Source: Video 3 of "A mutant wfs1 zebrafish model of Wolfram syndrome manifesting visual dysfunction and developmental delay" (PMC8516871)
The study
Wolfram syndrome is a human disorder with optic atrophy, mostly caused by recessive WFS1 mutations. Zebrafish have two orthologues, wfs1a and wfs1b. The authors compare fish homozygous for a nonsense mutation in either gene with wild-type (AB) fish, looking at development, motor neurons, retina, vision and fertility.

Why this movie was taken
It is an example of the optokinetic test of visual function. A 12-month-old fish was anaesthetised, held in foam in a dish of tank water inside a drum with a black and white grating, and tested after it woke. The drum turned at 16 rpm (96 degrees per second), 30 s clockwise and 30 s anticlockwise; this is a cropped portion, direction not stated. Filmed through a stereomicroscope at 30 frames per second, no fluorescent marker; the printed clock runs from 0 to 3.3 s. No scale given. Genotype is not labelled: wild type, wfs1a or wfs1b mutant; the file order suggests wild type, but this is unsure.

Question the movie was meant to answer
Do the eyes move in response to the rotating grating, and if so how and how often?

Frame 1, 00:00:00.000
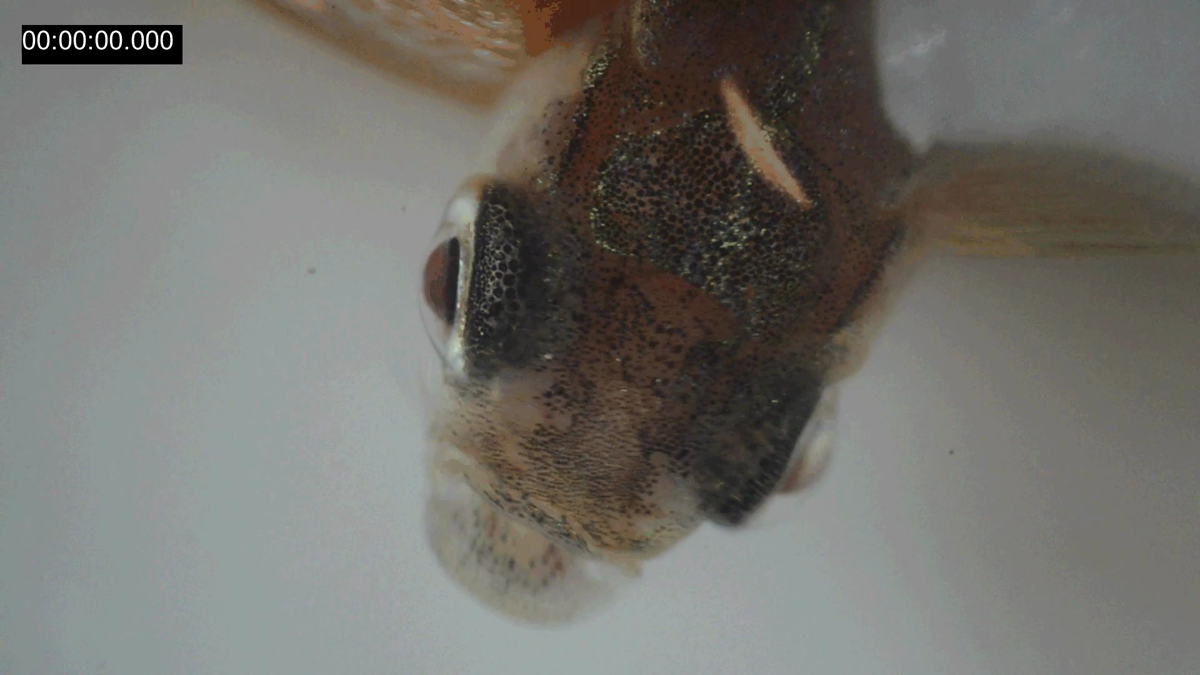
This is the optokinetic system of an adult zebrafish, seen from above with the snout toward the lower part of the field. Both eyes sit at the sides of the head, and the right one shows its clear cornea, protruding lens and pigmented, reflective eye wall.

From other work, direction-selective retinal ganglion cells carry whole-field motion through the optic nerve to the pretectum. The pretectum drives oculomotor and abducens neurons, whose medial and lateral rectus muscles turn both eyes slowly with the scene. Hindbrain burst neurons then snap the eyes back, giving nystagmus. Tracking keeps the image steady on the retina, so the test probes the whole loop. That makes it relevant to Wolfram syndrome, in which ganglion cells degenerate, although a muscle or brainstem fault could also weaken the response. At 96 degrees per second, the eyes probably lag well behind the grating.

Both eyes are present and, at this scale, look grossly intact, but the retina and optic nerve are hidden. The left eye is partly concealed, so the right offers the better readout. The extended, pale jaw may be part of a breathing stroke. One frame gives only a starting eye position; it cannot show tracking, wakefulness or genotype, and the grating is out of view.

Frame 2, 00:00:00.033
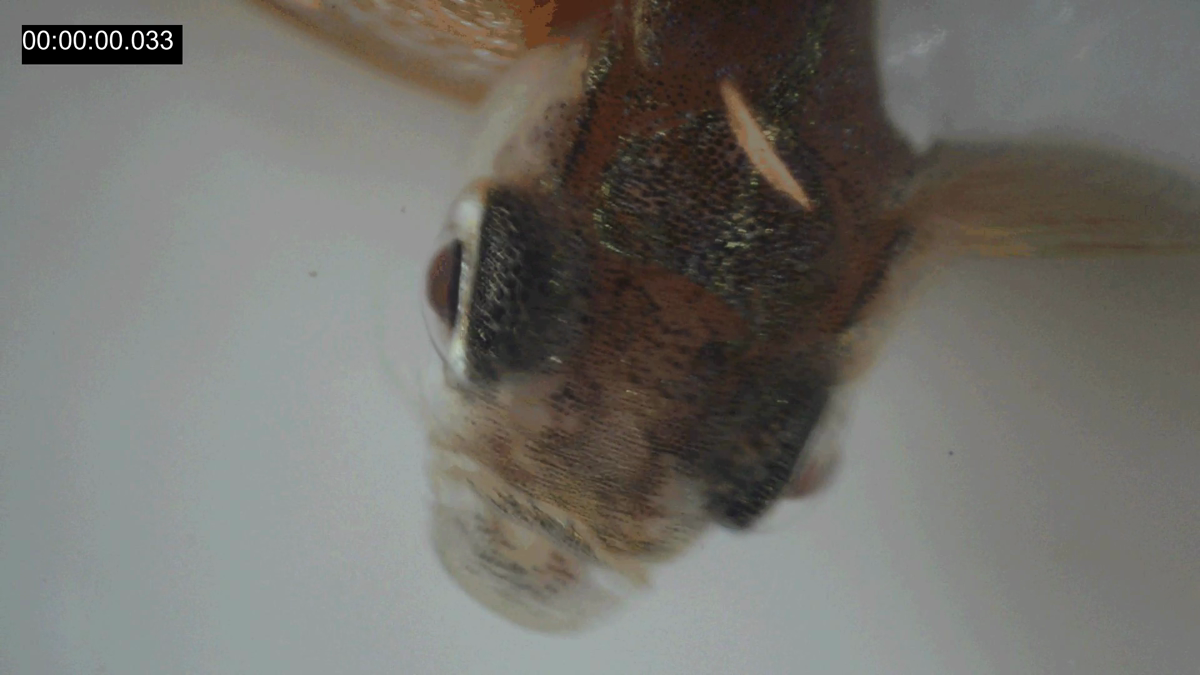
The fish swings its head toward its left within a single 33 ms frame, and both eyes are carried along with it. The pigment cells over the snout and between the eyes smear into parallel streaks, and the snout shifts farther than the tissue behind the eyes. The left pectoral fin and the trunk barely move, so the head is bending on a held body and the dish is not sliding.

A fish has no flexible neck, so this is probably a brief contraction of left anterior trunk muscle driven by hindbrain and spinal motor circuits. That would suggest the animal has regained motor activity after anaesthesia, though a passive rebound against the foam remains possible. It could be part of an attempt to turn with the grating, or a struggle.

Within the head, both eyes turn about 2 degrees toward the fish's right, while the head itself turns less than 1 degree to the left. This could be the start of slow optokinetic tracking, which would need right lateral and left medial rectus, or a vestibulo-ocular counter-turn against the head swing. One step cannot separate them.

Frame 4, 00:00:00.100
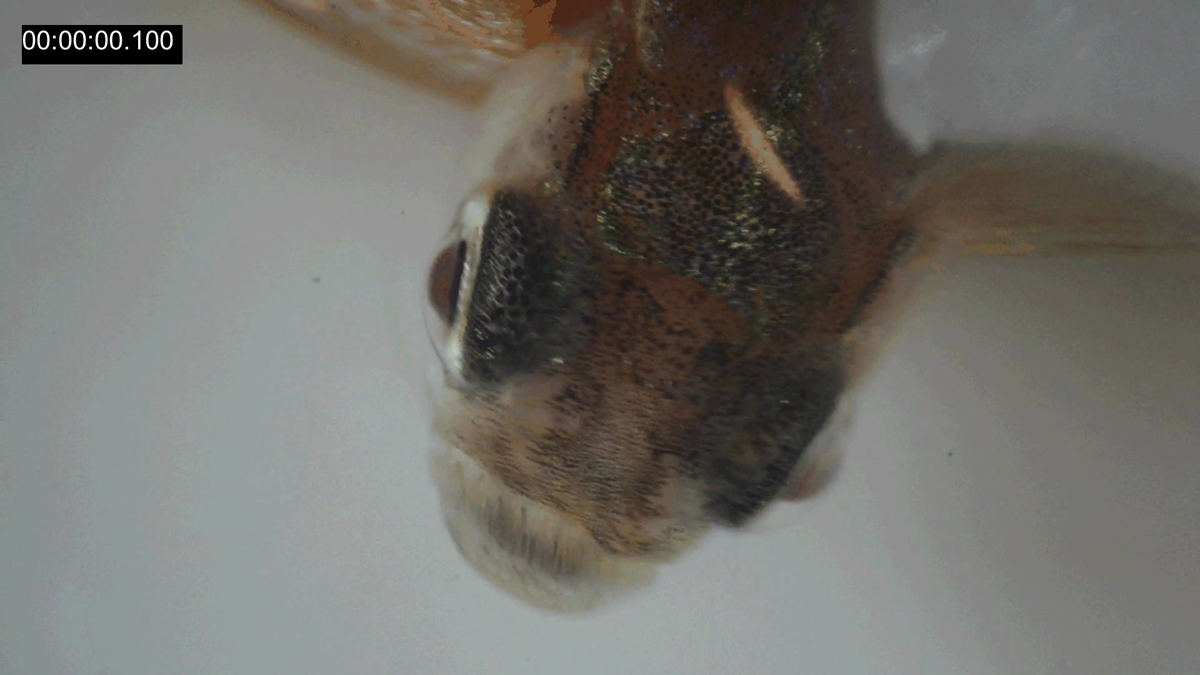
The fish turns both eyes smoothly toward its right while its head rocks out and back. Relative to the head, the right eye rotates tailward and the left snoutward by 3 to 4 degrees in 67 ms, continuing the small turn already begun. The head's own orientation is almost unchanged over this interval, so a vestibular counter-turn cannot account for all of it. Slow tracking is likelier: the drum turns about 6 degrees in the same time, so the eyes would be following at roughly half its speed, if it turns that way.

The leftward head swing ends and reverses. The skin melanophores over the snout and between the eyes are crisp at 0.066 s, when the head is nearly still at its leftmost point, then smear again as it moves back to the right. Alternating anterior trunk muscles could drive this, as could elastic recoil from the body and foam. Struggling remains possible.

The jaw moves on its own. It shortens toward the snout, and its pigment streaks along the body axis while the head's streaks run across it. This is probably jaw closure, with adductor muscles completing a breathing stroke or a gape.

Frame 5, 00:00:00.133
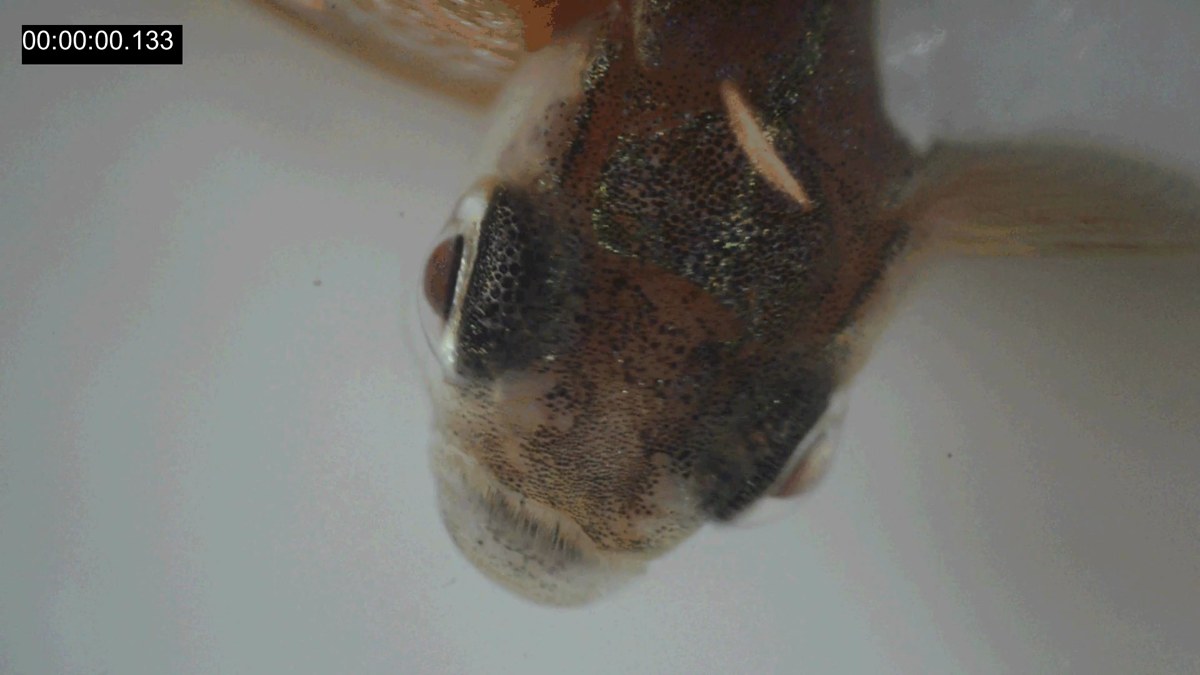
The fish carries its head further toward its right, extending the return swing but slowing as it goes. Snout melanophores that were long streaks are now short dashes, and those around the eyes are nearly round, so the front of the head still moves most while the trunk and left pectoral fin move far less. Right anterior trunk muscle could be pulling, or the stretched body wall and foam may be recoiling; one decelerating stroke fits both.

The jaw has drawn back slightly more, and many of its pigment cells are now distinct, so closure is probably near its end. Dark lines persist at the lip margin beside sharp spots, so some jaw streaks I earlier took for motion may be skin folds or elongated pigment.

Both eyes add about another 1 degree of rightward turn within the head, less than in the previous frames. The head is itself turning right by nearly 1 degree, so gaze relative to the dish keeps moving right at close to its earlier rate. That fits continued slow tracking, with the eyes yielding some of the work to the head.

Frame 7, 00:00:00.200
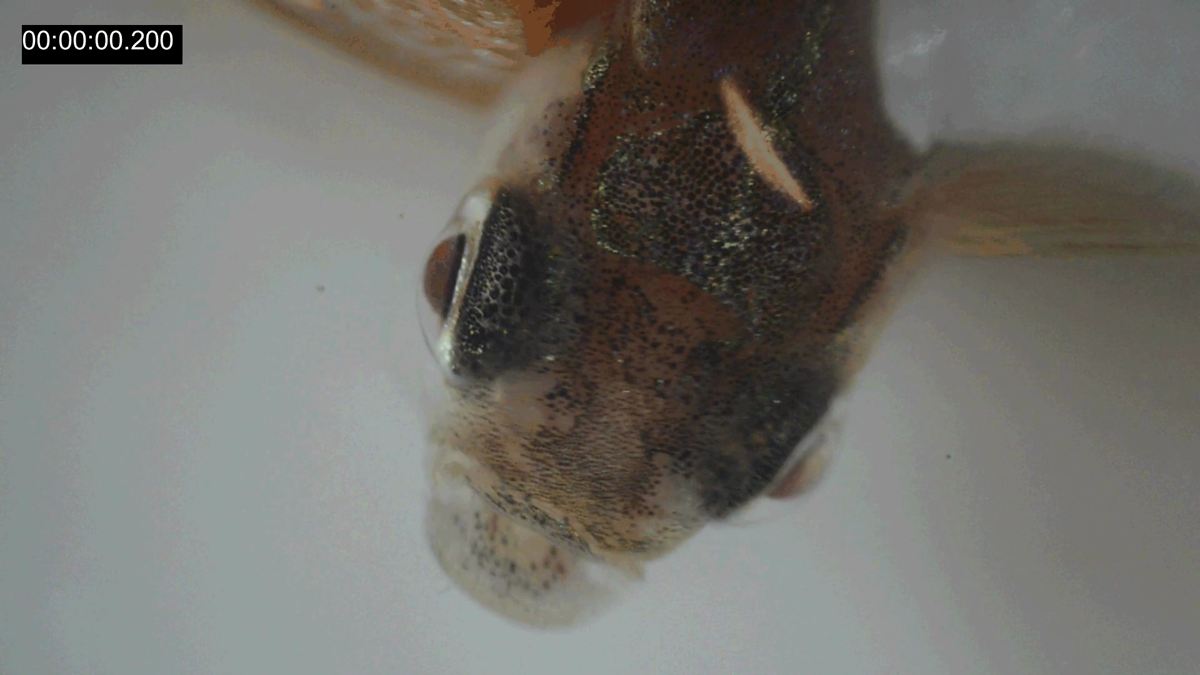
The fish reopens its mouth in about 67 ms, so the closure I described earlier has reversed. Its jaw tissue blurs along the body axis at 0.166 s, then lies farther forward with distinct pigment spots, suggesting that opening is nearly complete. The dark lines at the lip margin have gone and a pigmented snout edge is exposed, so those lines probably included folds that the extending jaw pulled flat. From other work, hyoid and opercular muscles lower the jaw, and the linked cyprinid upper jaw slides forward. Extended, drawn back and extended again in about 0.2 s fits one breathing cycle, though gaping is possible.

The head comes to rest at its rightmost point at 0.166 s, where snout melanophores sharpen, then drifts slightly left. Its swing takes roughly as long as the jaw cycle, so the two may be linked, but one cycle cannot establish this.

Both eyes keep turning right within the head, by about 3 degrees here and 9 degrees since the start, with no quick return yet. At about 45 degrees per second while the drum turns at 96, this looks like a slow phase following at roughly half speed.

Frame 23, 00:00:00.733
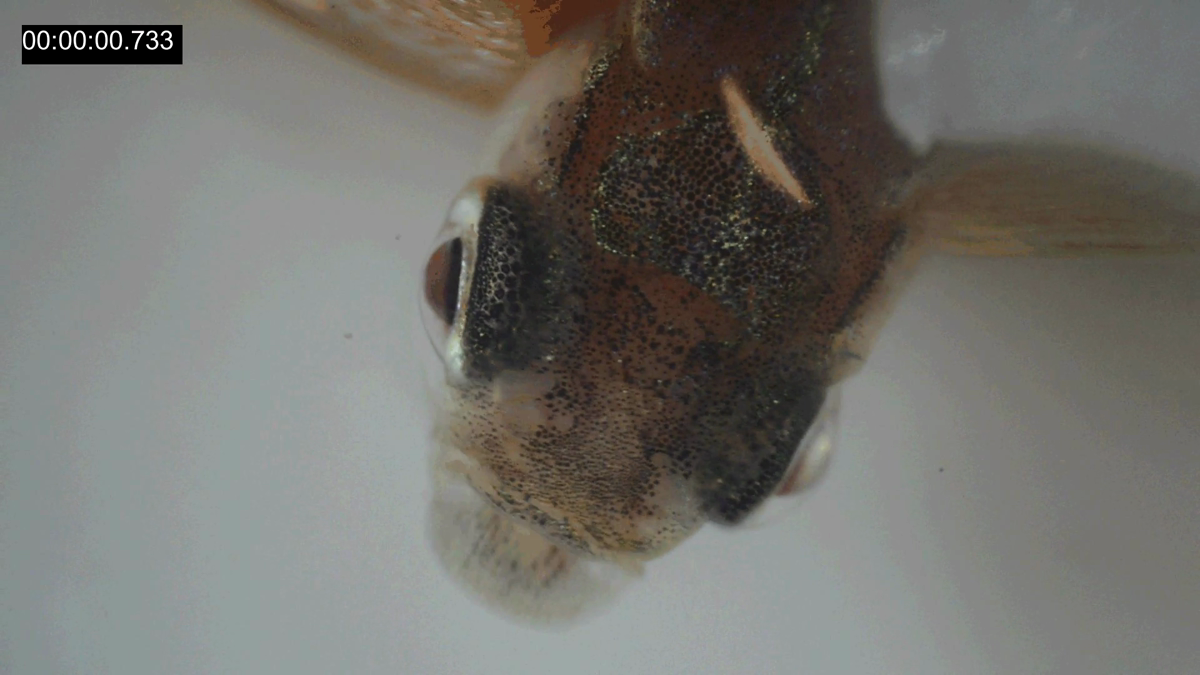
The fish shows clear nystagmus: both eyes drift together toward its right, then snap back left. The slow phase seen from the start ends near 0.233 s, and the eyes jump about 13 degrees leftward by 0.300 s. A second slow phase covers about 13 degrees at nearly 50 degrees per second, a second reset of 12 to 14 degrees follows between 0.567 and 0.633 s, and a third slow phase is under way. The eyes look alike at 0.200 and 0.566 s because a whole track-and-reset cycle lies between them.

The drift is about half drum speed, which fits optokinetic tracking with much residual slip, although drum direction is not stated. Burst neurons probably drive the resets.

The head and jaw run separately at about five cycles per second, the jaw extending as the head leaves the right and drawing back as it returns. Restrained adults ventilate at 1 to 6 Hz [PMC9587047], so breathing probably sets this pace, with foam or one restrained gill cover turning symmetric strokes into a sideways rock. Struggling looks less likely; restrained swimming remains possible because the tail is hidden.

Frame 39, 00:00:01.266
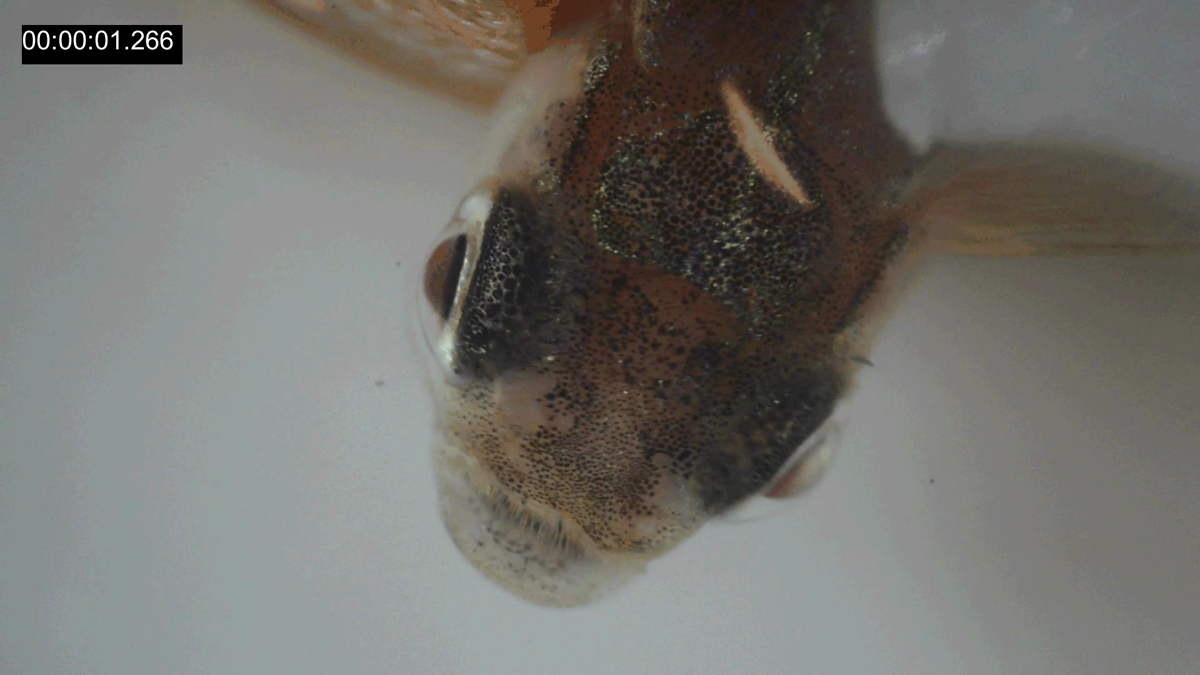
The fish completes a third track-and-reset cycle and starts its fourth slow phase. Both eyes drift right until 0.933 s, snap about 15 degrees left by 1.000 s, most of it within one frame, then drift right again by 13 to 15 degrees by 1.266 s. That new drift runs at about 50 degrees per second. The head and jaw match at 1.066 and 1.266 s, yet the right eye has turned about 10 degrees tailward and the left snoutward between them. This is steady following spread over several frames.

The slow turn to the right would use right lateral and left medial rectus. From other work, abducens motor neurons drive the lateral rectus, and internuclear neurons in the abducens recruit the opposite oculomotor cells for the medial rectus [PMC6936144], while burst neurons drive quick phases. Both eyes moving almost equally suggests this yoking works.

Three resets in the same direction, each after opposite drift, are the pattern expected of optokinetic nystagmus and not of scanning in both directions. Spontaneous nystagmus could look the same, since no stationary-drum period is shown. Breathing and head rocking continue.

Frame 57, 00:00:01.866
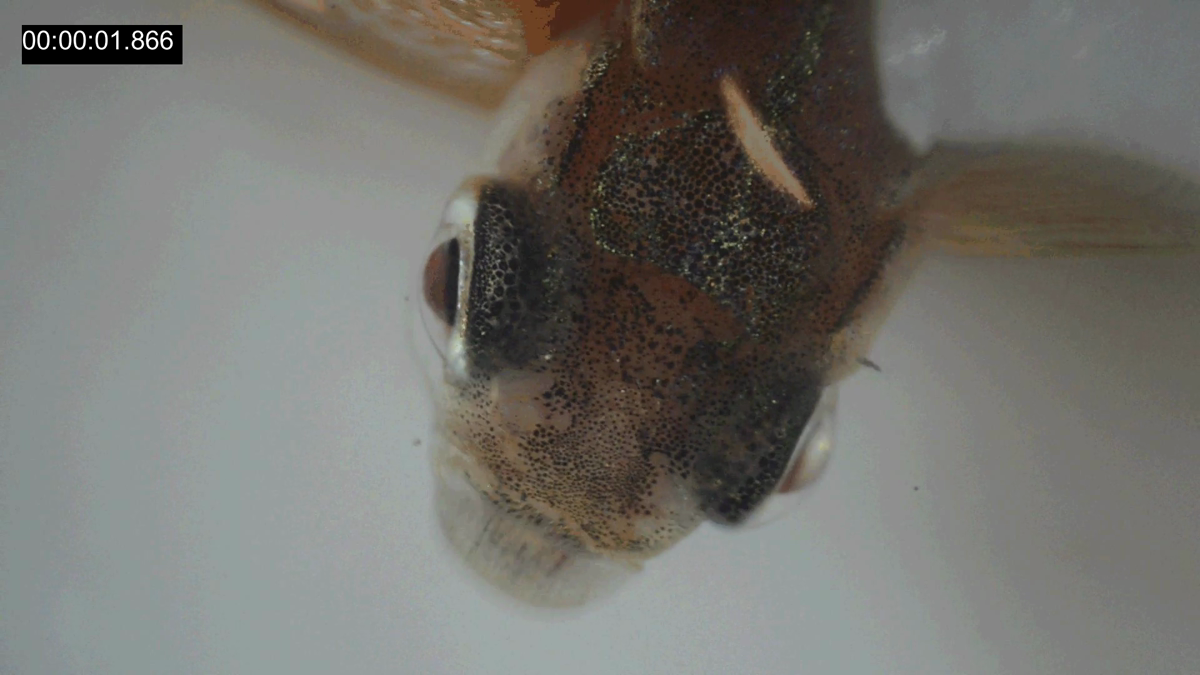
The fish makes its longest tracking sweep so far. The slow phase already under way continues until 1.400 s, by which time both eyes have turned 20 to 22 degrees rightward from their last reset. They then snap back about 23 degrees by 1.466 s. The next slow phase covers 16 to 17 degrees, and another reset returns 11 to 13 degrees between 1.800 and 1.833 s, leaving a new slow phase barely begun at 1.866 s.

The resets outpace any tracking, at several hundred degrees per second. They are probably fired by left hindbrain burst neurons, with left abducens motor neurons pulling the left lateral rectus and internuclear neurons recruiting the right medial rectus.

Tracking speed stays near 50 degrees per second during the long sweep, so the reset came late and the drift did not simply speed up. Eye position at reset differs between cycles, so a fixed eccentricity is unlikely to be the only trigger. The head's rocking also stretched, with leftmost points at 1.166 and 1.400 s compared with the usual spacing near 0.19 s. The late reset and the delayed rock may be related, or coincide by chance.

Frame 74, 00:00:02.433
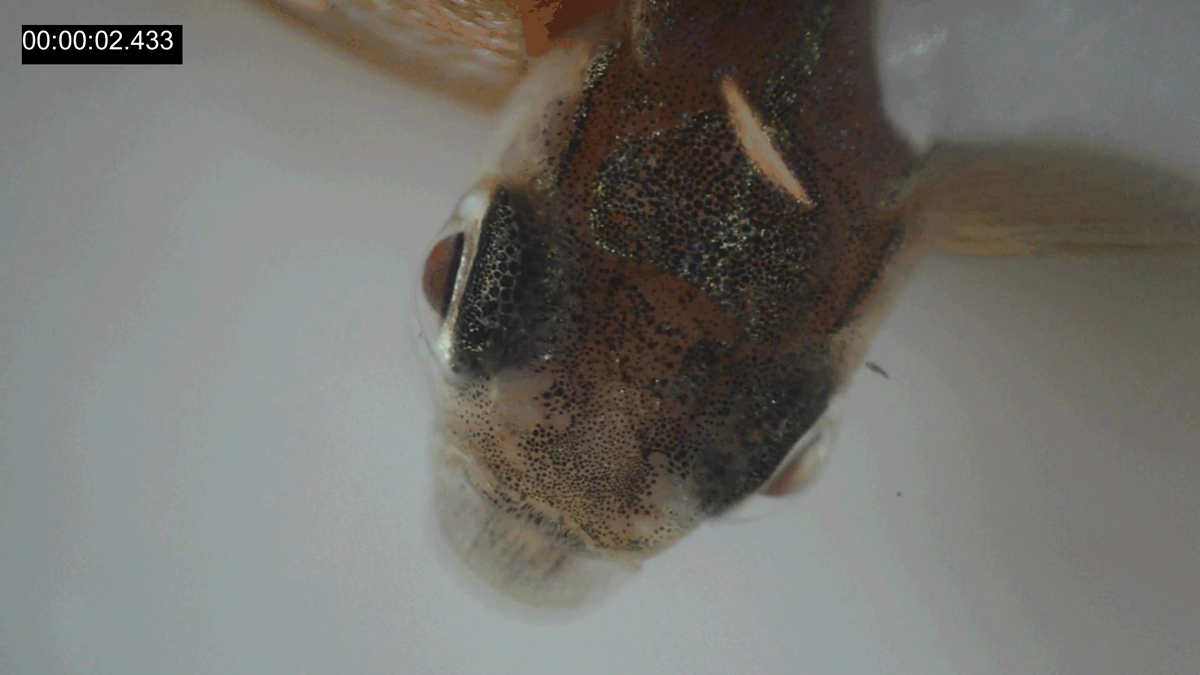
The fish keeps up the nystagmus with one more full cycle. Both eyes drift right by 15 to 16 degrees until 2.166 s, flick back left by about 16 degrees by 2.233 s, and have drifted right another 10 degrees by 2.433 s. The rightward turn between 2.233 and 2.433 s, seen against a head and jaw at the same point in the breathing cycle, is therefore a slow phase. The likeness of the eyes at 1.866 and 2.233 s arises because each follows a reset.

Six resets have now all gone left and every drift right. This one-way beat is what a visual scene moving steadily toward the right side of the fish would produce. Pretectal motion-sensitive neurons would then be holding the eyes to about half drum speed, leaving considerable slip across the retina for the loop to work on.

The resets come 0.33 to 0.47 s apart, roughly two breathing rocks each. The drift also ripples: the eyes turn faster within the head as it rocks left and slower as it rocks right. That suggests partial compensation for head turning, probably vestibulo-ocular, optokinetic or both. Breathing continues unchanged.

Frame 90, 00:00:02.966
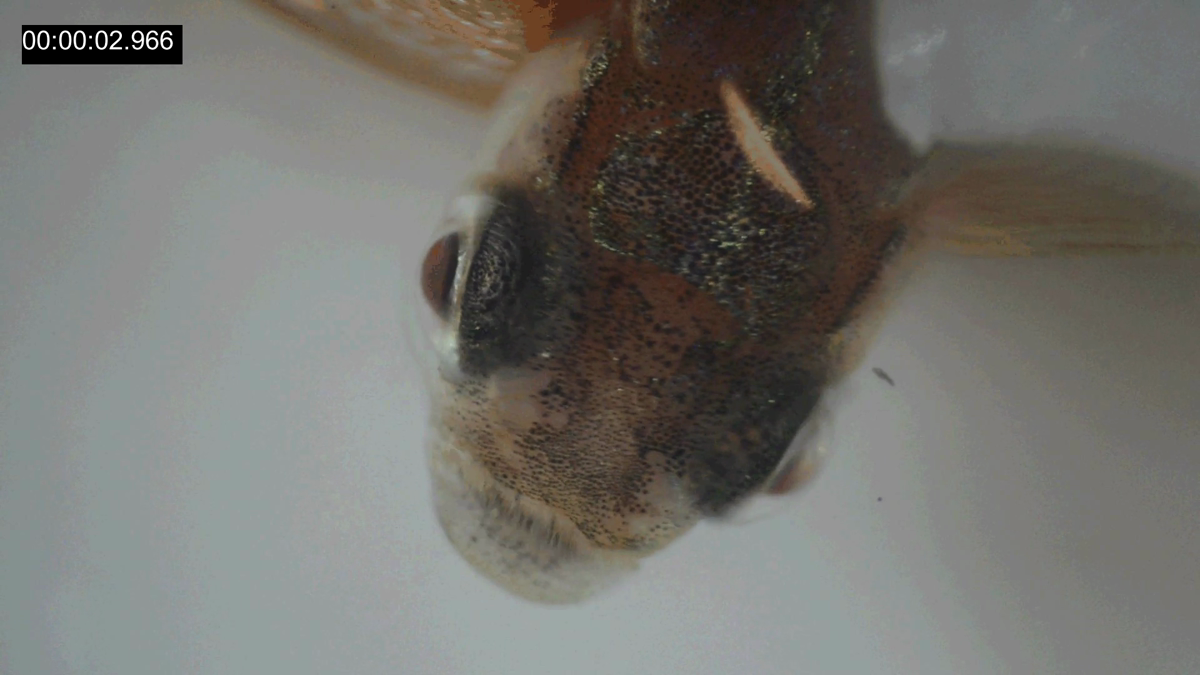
The fish completes one more cycle and is caught in the middle of a reset. The slow phase carries both eyes right until about 2.533 s, stalls for a frame, and ends in a leftward flick of 12 to 13 degrees by 2.600 s. A further slow phase of 14 to 16 degrees lasts until 2.933 s. By 2.966 s the eyes have already swung 11 to 13 degrees back, and pigment on the right eye wall smears into arcs while nearby skin is far less blurred, so the globe is probably still rotating in its socket.

That leftward turn is the eighth quick phase, all in the same direction. It takes about one frame, outpacing the drum's 3 degrees, and fits burst-driven left abducens neurons and their internuclear partners.

The eyes look similar at 2.433 and 2.800 s although they have drifted, reset and drifted again between those moments. Slow drift remains near 50 degrees per second, with no sign of fading across the clip. The eyes' working range has shifted a few degrees rightward, so the resets are no longer returning them quite as far left. Breathing continues.

